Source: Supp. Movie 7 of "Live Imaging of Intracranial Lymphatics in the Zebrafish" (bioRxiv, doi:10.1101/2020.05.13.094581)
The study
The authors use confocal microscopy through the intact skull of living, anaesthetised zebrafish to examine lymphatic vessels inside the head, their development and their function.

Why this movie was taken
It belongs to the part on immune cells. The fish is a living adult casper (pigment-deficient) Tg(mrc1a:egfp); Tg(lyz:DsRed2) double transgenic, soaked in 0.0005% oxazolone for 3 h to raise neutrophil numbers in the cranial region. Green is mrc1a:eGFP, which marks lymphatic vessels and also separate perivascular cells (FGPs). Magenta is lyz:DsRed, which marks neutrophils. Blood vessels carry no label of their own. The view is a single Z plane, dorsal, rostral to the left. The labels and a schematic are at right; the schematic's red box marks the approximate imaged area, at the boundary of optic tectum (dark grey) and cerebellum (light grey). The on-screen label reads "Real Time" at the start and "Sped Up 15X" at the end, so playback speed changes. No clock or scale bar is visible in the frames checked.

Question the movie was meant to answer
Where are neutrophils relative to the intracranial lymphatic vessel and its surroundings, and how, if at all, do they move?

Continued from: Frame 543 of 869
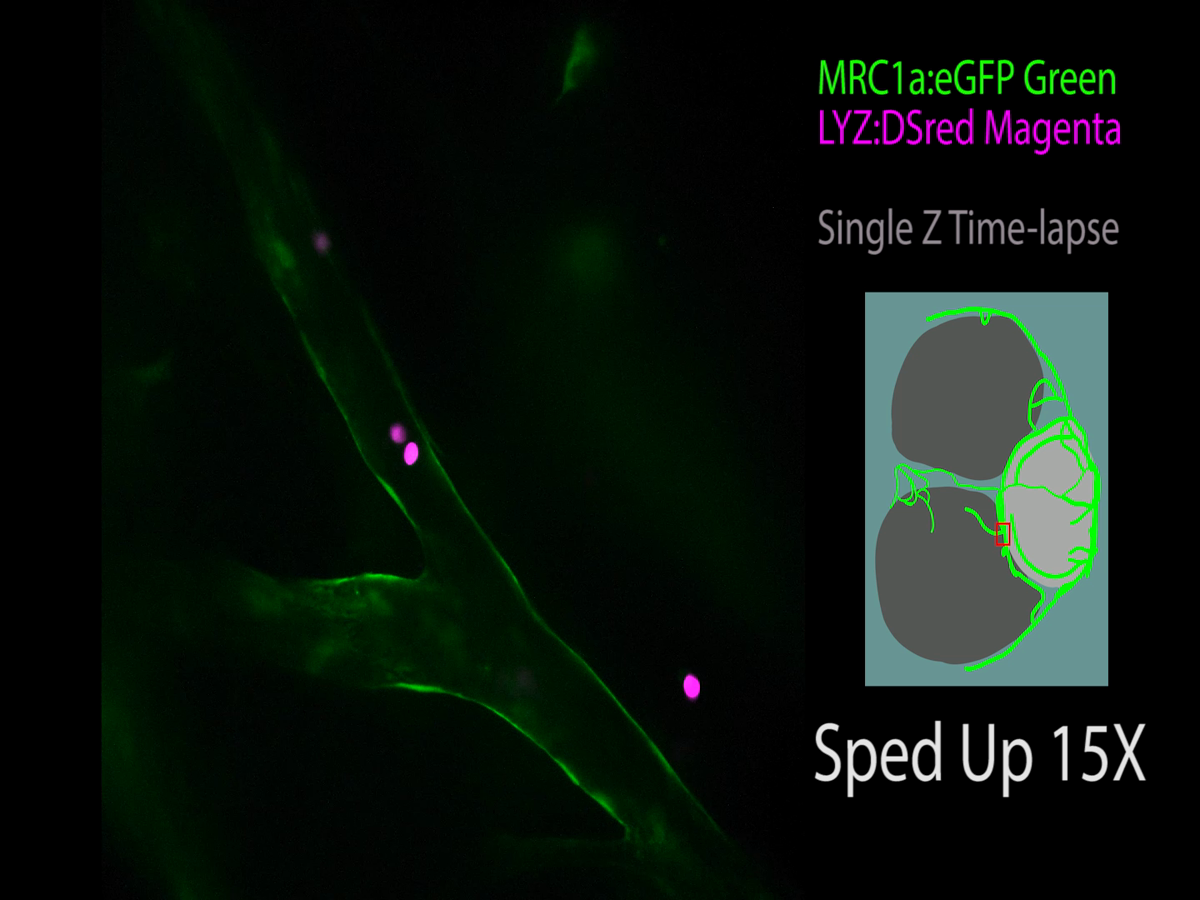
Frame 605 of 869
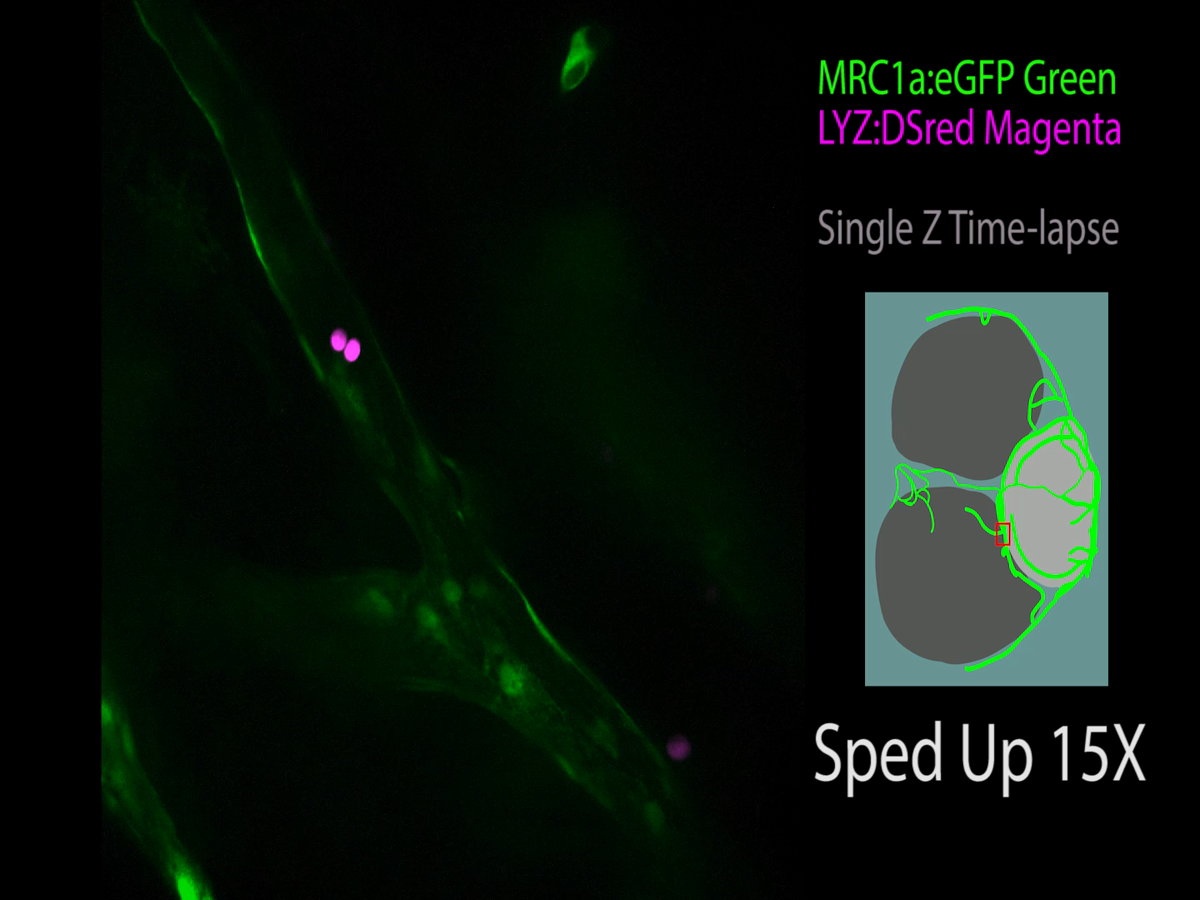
The paired neutrophils are losing speed as they move rostrally along the lymphatic, from over one cell length per step to about half. The vessel does not widen enough to explain this, and the earlier single cell took longer steps here, so lymph flow probably varies over time; drag on endothelium or active crawling could also contribute. The gap between the pair closes early, and they then stay touching while turning from end-to-end toward side-by-side. They may therefore now be adhering to each other, so my case against their being stuck together holds only for earlier. A touching pair could be turned this way by flow that is uneven across the lumen.

Outside, the bright neutrophil moves off caudally, so its slowing near the resident cell was not firm arrest. Fainter ones follow caudally on offset paths, one over four views at about six cell diameters per step, strengthening the case for blood transport.

A late focal shift reveals endothelial patches, hides the stationary and junction neutrophils and brightens the resident one.

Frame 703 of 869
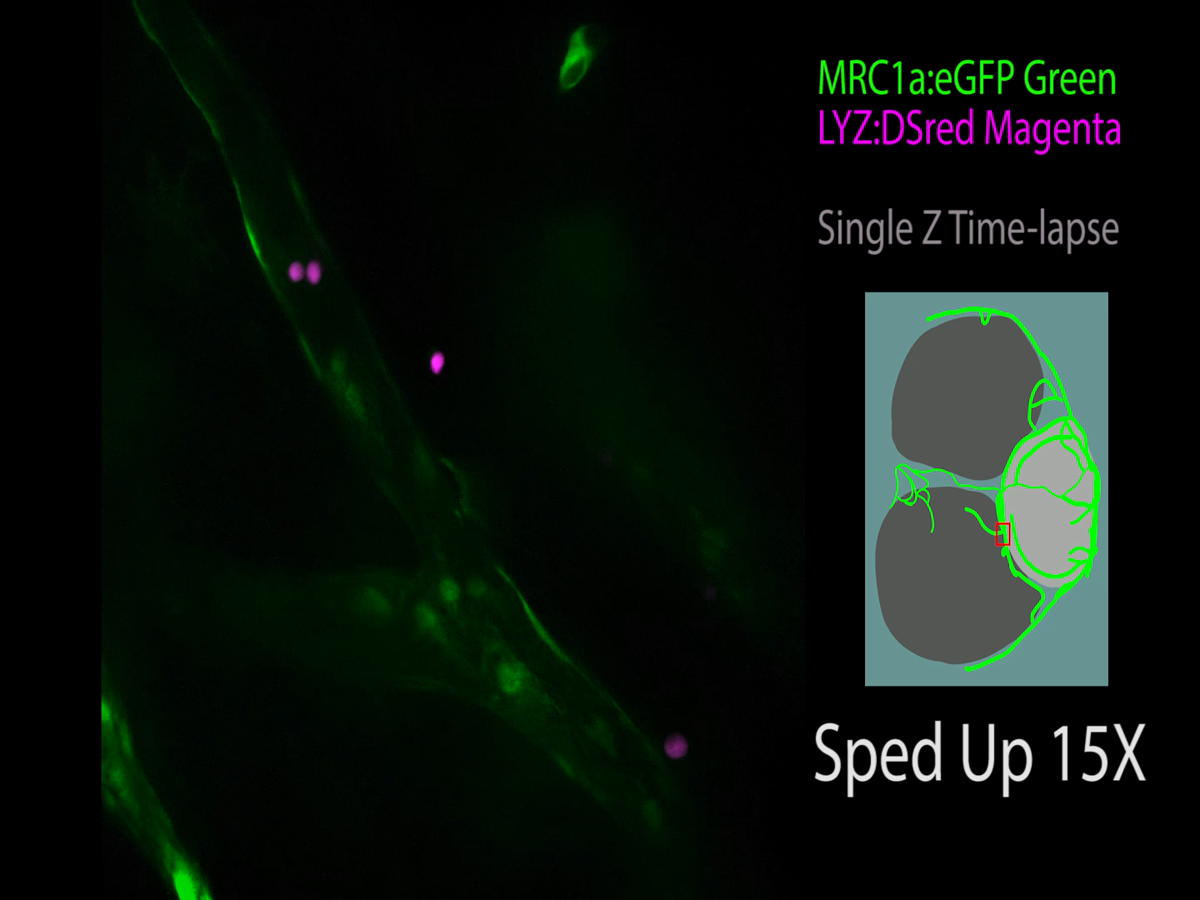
The paired neutrophils keep moving rostrally in the lymphatic, with steps that first shorten to about half a cell length, then rise briefly to nearly one. Their earlier loss of speed was therefore not the start of arrest, and fluctuating lymph flow remains the best fit. The pair finishes turning until it lies nearly across the lumen, while the spacing between cell centres stays almost constant. That favours two cells bound together and rotated by uneven flow, though coordinated crawling is not excluded at this slower pace. The slight gap between them probably reflects smaller outlines as they dim, rostral cell first, while the tilted vessel carries them out of the focal plane.

Outside the wall, a faint neutrophil and then a bright one travel caudally along almost the same course, over ten times faster than the pair. Such repeated, directed transit strongly suggests an unlabelled blood vessel. Yet the bright cell runs only about half as fast as the first bright cell followed in this clip, so the outer stream is still slowing. The resident neutrophil stays beside the caudal wall.

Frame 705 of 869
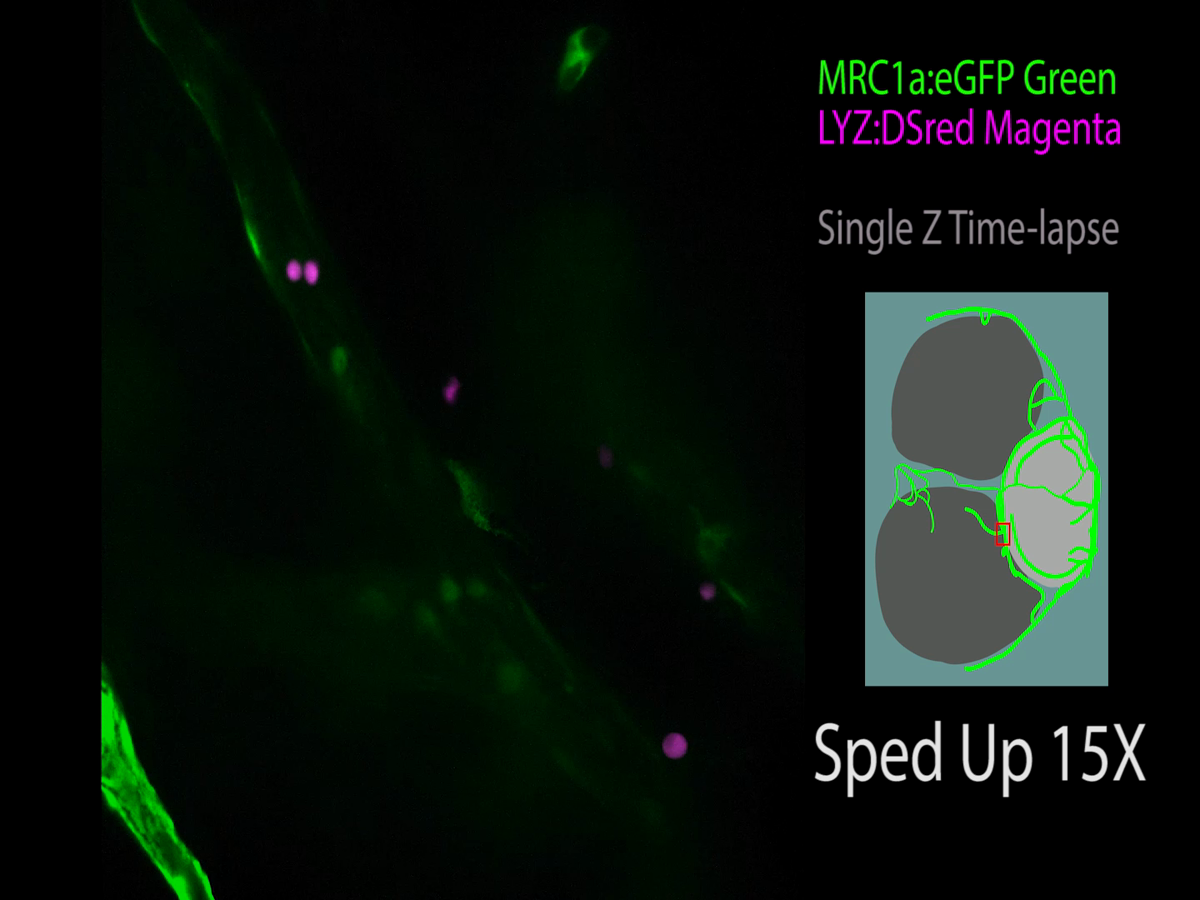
Nothing in the lymphatic changes course over this very short interval. The paired neutrophils shift rostrally by only a fraction of a cell length, still side by side across the lumen. Most of the change is a focal shift, and both cells brighten with it. That supports my reading that their dimming was loss of focus, not cells leaving the vessel.

Outside the wall, a neutrophil appears about one and a half cell diameters farther caudally, dimmer and irregular in outline. If it is the same cell, it continues the caudal transit expected in a blood vessel. The resident neutrophil and two farther ones sharpen in place, so they remain parked at this depth.

The new plane also reveals a speckled, elongated mrc1a-positive body with a thin extension along the lymphatic's outer side, perhaps a perivascular FGP or a grazed piece of wall. The second vessel, probably lymphatic, shows its meshlike endothelial surface, while the probable endothelial nuclei at the junction fade.

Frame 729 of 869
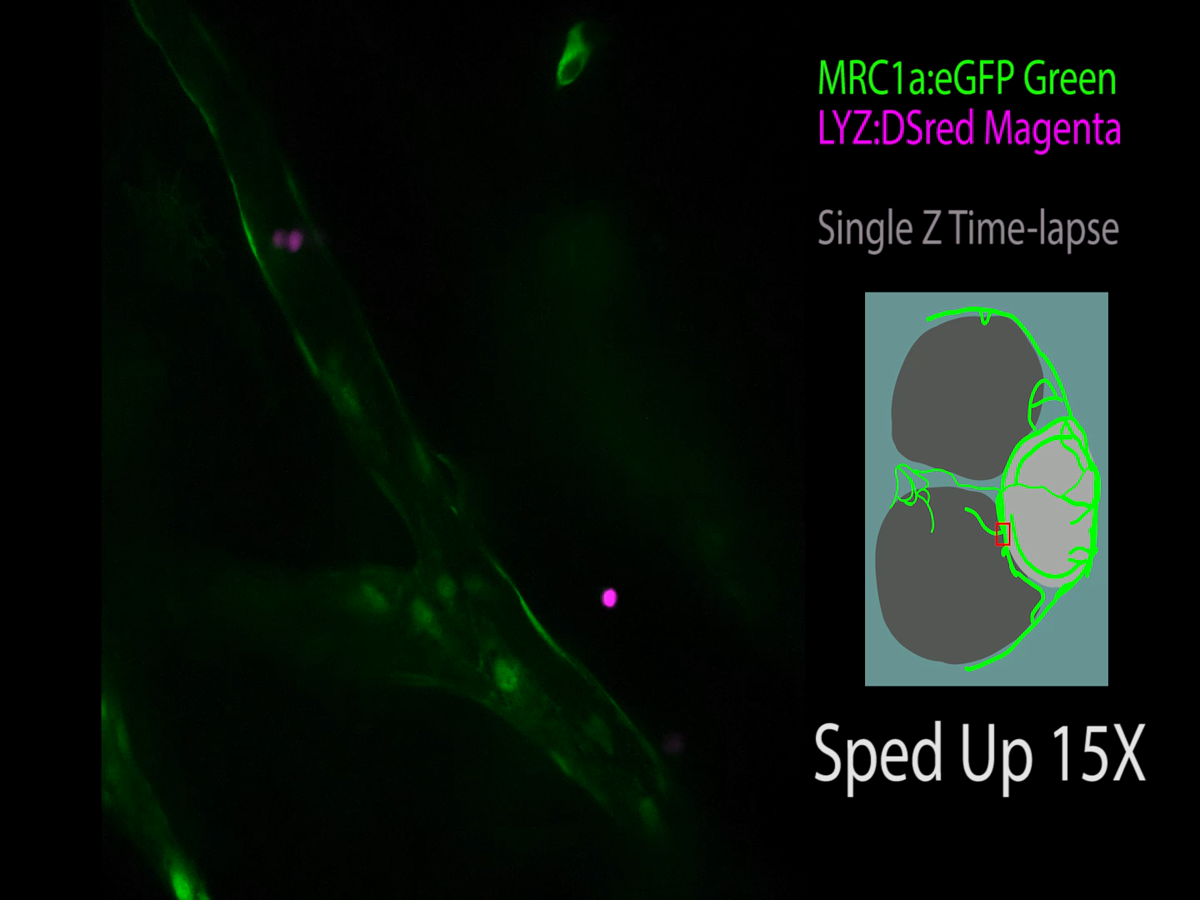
The paired neutrophils move rostrally together in the lymphatic, by about one and a half cell lengths in total, side by side across the lumen, and gather speed as they go. The second half of the interval covers nearly twice the distance of the first, so lymph flow has probably picked up again after its slow phase. They dim just as both walls sharpen around them, so they probably ride off the tube's mid-depth, where shear could have turned the pair, although contact with the wall is also possible.

Outside, a single neutrophil can be followed through the interval, passing caudally without reversing or stopping. It therefore was the same cell I followed cautiously before, and supports transport in a blood vessel. It covers seven to eight times the pair's distance, less than the tenfold difference before, mainly because the pair has sped up, and it slows modestly toward the resident cell.

The resident and farther neutrophils change only with focus. The speckled mrc1a-positive body resolves into thin outlines beside the lymphatic wall, favouring a separate perivascular FGP.

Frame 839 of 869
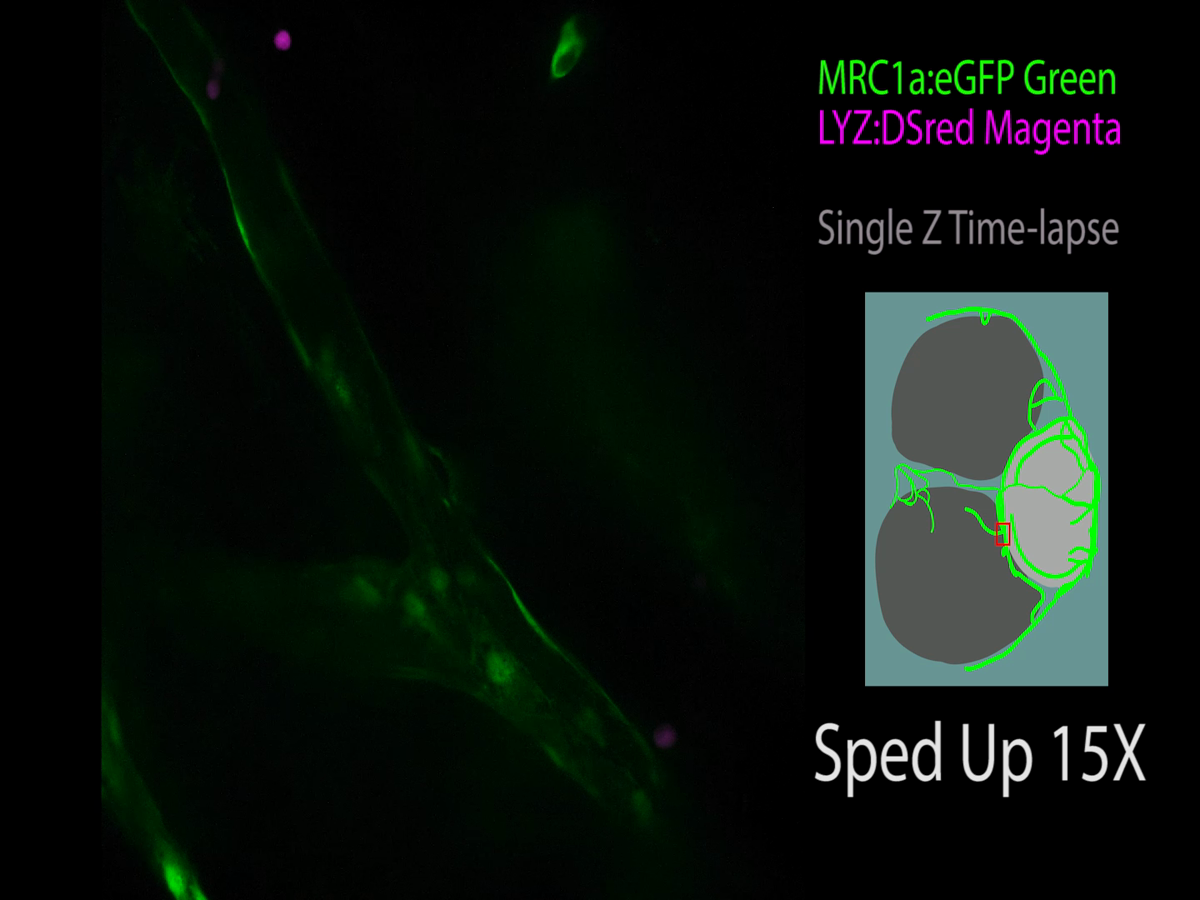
The paired neutrophils separate and reorient as they travel rostrally through the lymphatic, so my reading of two cells bound together now looks wrong, unless their contact was loose or temporary. The cell nearer mid-lumen pulls ahead, turning the pair from side by side to end to end, and their centre spacing more than doubles before closing partway. Lymph flow that is faster away from the wall could produce this, whereas the later closing needs the leader to slow, perhaps near endothelium, or some crawling. Steps begin at about two cell lengths and shorten unevenly towards one, without reversal. The leader fades first, as the earlier cells did near this end, so loss of focus is more likely than exit from the vessel.

Outside, the bright neutrophil keeps moving caudally, passes beside the resident cell without stopping, and dims as it leaves the focal plane beyond it. The resident cell therefore does not block that path. After a long quiet spell, another bright neutrophil enters near the rostral end at the close and is already heading caudally. The resident neutrophil brightens but holds its place beside the caudal wall.

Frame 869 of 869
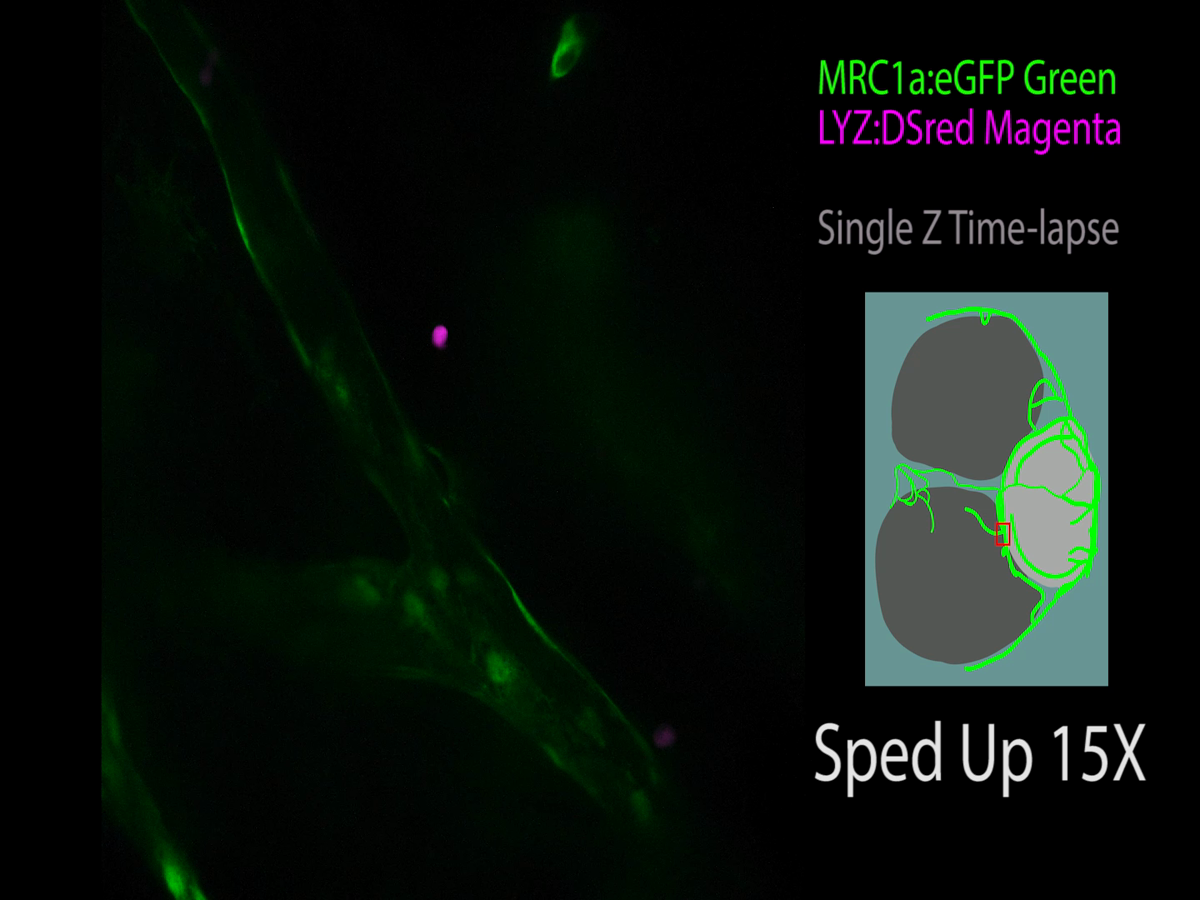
The neutrophil that had just appeared outside the lymphatic, near its rostral end, travels caudally alongside the vessel through every view, never reversing. It covers about seventeen cell diameters at a nearly even pace, quickening only towards the end. Meanwhile the pair inside the lymphatic moves little more than half a cell length rostrally, its slowest stretch, and fades further. The two movements are opposite in direction and differ more than twentyfold in speed, which again fits two separate streams, lymph and blood. At its present pace the pair could also be touching or crawling on endothelium.

At the labelled 15X, this outside cell covers about one cell diameter per second if the file plays at about 30 frames per second. That is slow for freely flowing blood. In mouse venules, neutrophils roll along endothelium by brief adhesive bonds at tens of micrometres per second (PMC7700516), so rolling is fast enough to account for it. Blood flow that has become sluggish would do the same, and the smooth pace and the gradual slowing of successive outer cells favour that. Neither the vessel wall nor the bonds are visible here.

The resident neutrophil stays beside the caudal wall, with no sign of entering the lymphatic.

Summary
The mrc1a:eGFP-positive lymphatic is a branched tube at the tectum–cerebellum boundary. It carries occasional neutrophils slowly rostrally and, by the schematic, toward the midline, most likely in lymph. In the first clip (frames 1–361; 15X from between 91 and 103), two single neutrophils moved rostrally inside it. One faded rostrally well before frame 243; the other reached the rostral limit of view by 345. In a second clip (377–869; 15X from between 487 and 493), two neutrophils left the junction together, turned, separated and faded rostrally.

Outside the wall, neutrophils passed caudally along a parallel path, roughly five to twenty-five times faster than the lymphatic cells where both could be measured. They slowed and became fewer over the recording: streaks too fast to follow at first, then cells that could be tracked, each group slower than the last until the final cells levelled out. Other neutrophils stayed parked beside the caudal wall, at the rostral wall and near the junction.

Comparing frames 1 and 869 corrects my statements that the tissue held still: vessel, FGP and resident neutrophil all drifted slowly and together. The lymphatic neutrophils travelled much farther relative to the walls.

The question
Largely answered. Neutrophils occur inside the lymphatic, moving slowly rostrally (1–345 and 381–869), and outside it, where many move caudally and faster (239–261, 321–359, 507–575, 640–761, 835–869) and a few stay put (243, 605, 869). Luminal position is best supported where cells lie sharp between two walls (147, 269, 543); for the parked cells at the wall and junction, a single plane cannot settle it.

Lymph flow is the best explanation inside. Taken at the real-time labels, cells advance about a diameter within seconds, while neutrophils crawling in mouse lymphatics take about two minutes (PMC5347029). Crawling or wall contact stays possible only in the slowest stretches (about 610–670 and 839–869). The outer path is probably blood: other movies of this study show labelled blood vessels running alongside intracranial lymphatics, but here the vessel is unlabelled. I saw no neutrophil cross the lymphatic wall. Without a clock or scale bar, speeds in micrometres remain approximate.

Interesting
1. Neutrophils travel in opposite directions on the two sides of the wall. This could reflect a lymphatic draining alongside a blood vessel. I am confident of the directions, less so of the outer vessel's identity. Labelling blood endothelium, and injecting separate tracers into tissue and blood, would test it.

2. The outer stream slows severalfold, from about two to four cell diameters per displayed frame at 239–263 to about one and a half at 321–353, one at 513–541 and half at 667–869. Circulation may be failing under anaesthesia, or neutrophils may increasingly roll on inflamed endothelium. The slowing is clear, the cause a guess. The lymphatic cells do not follow it simply: they run fastest at 213–233, and the pair enters the narrow vessel about as fast as the first clip's cells. Recording heartbeat and labelled red cells alongside neutrophils, with selectin blockade, would separate these.

3. The paired neutrophils met, turned from end-to-end to side-by-side, then separated. Uneven flow across the lumen acting on loosely touching cells could explain this, as could brief adhesion. The movements are clear, the cause uncertain. Fast volumetric imaging with tracer beads and a neutrophil actin reporter would show whether cells follow the fluid or propel themselves.

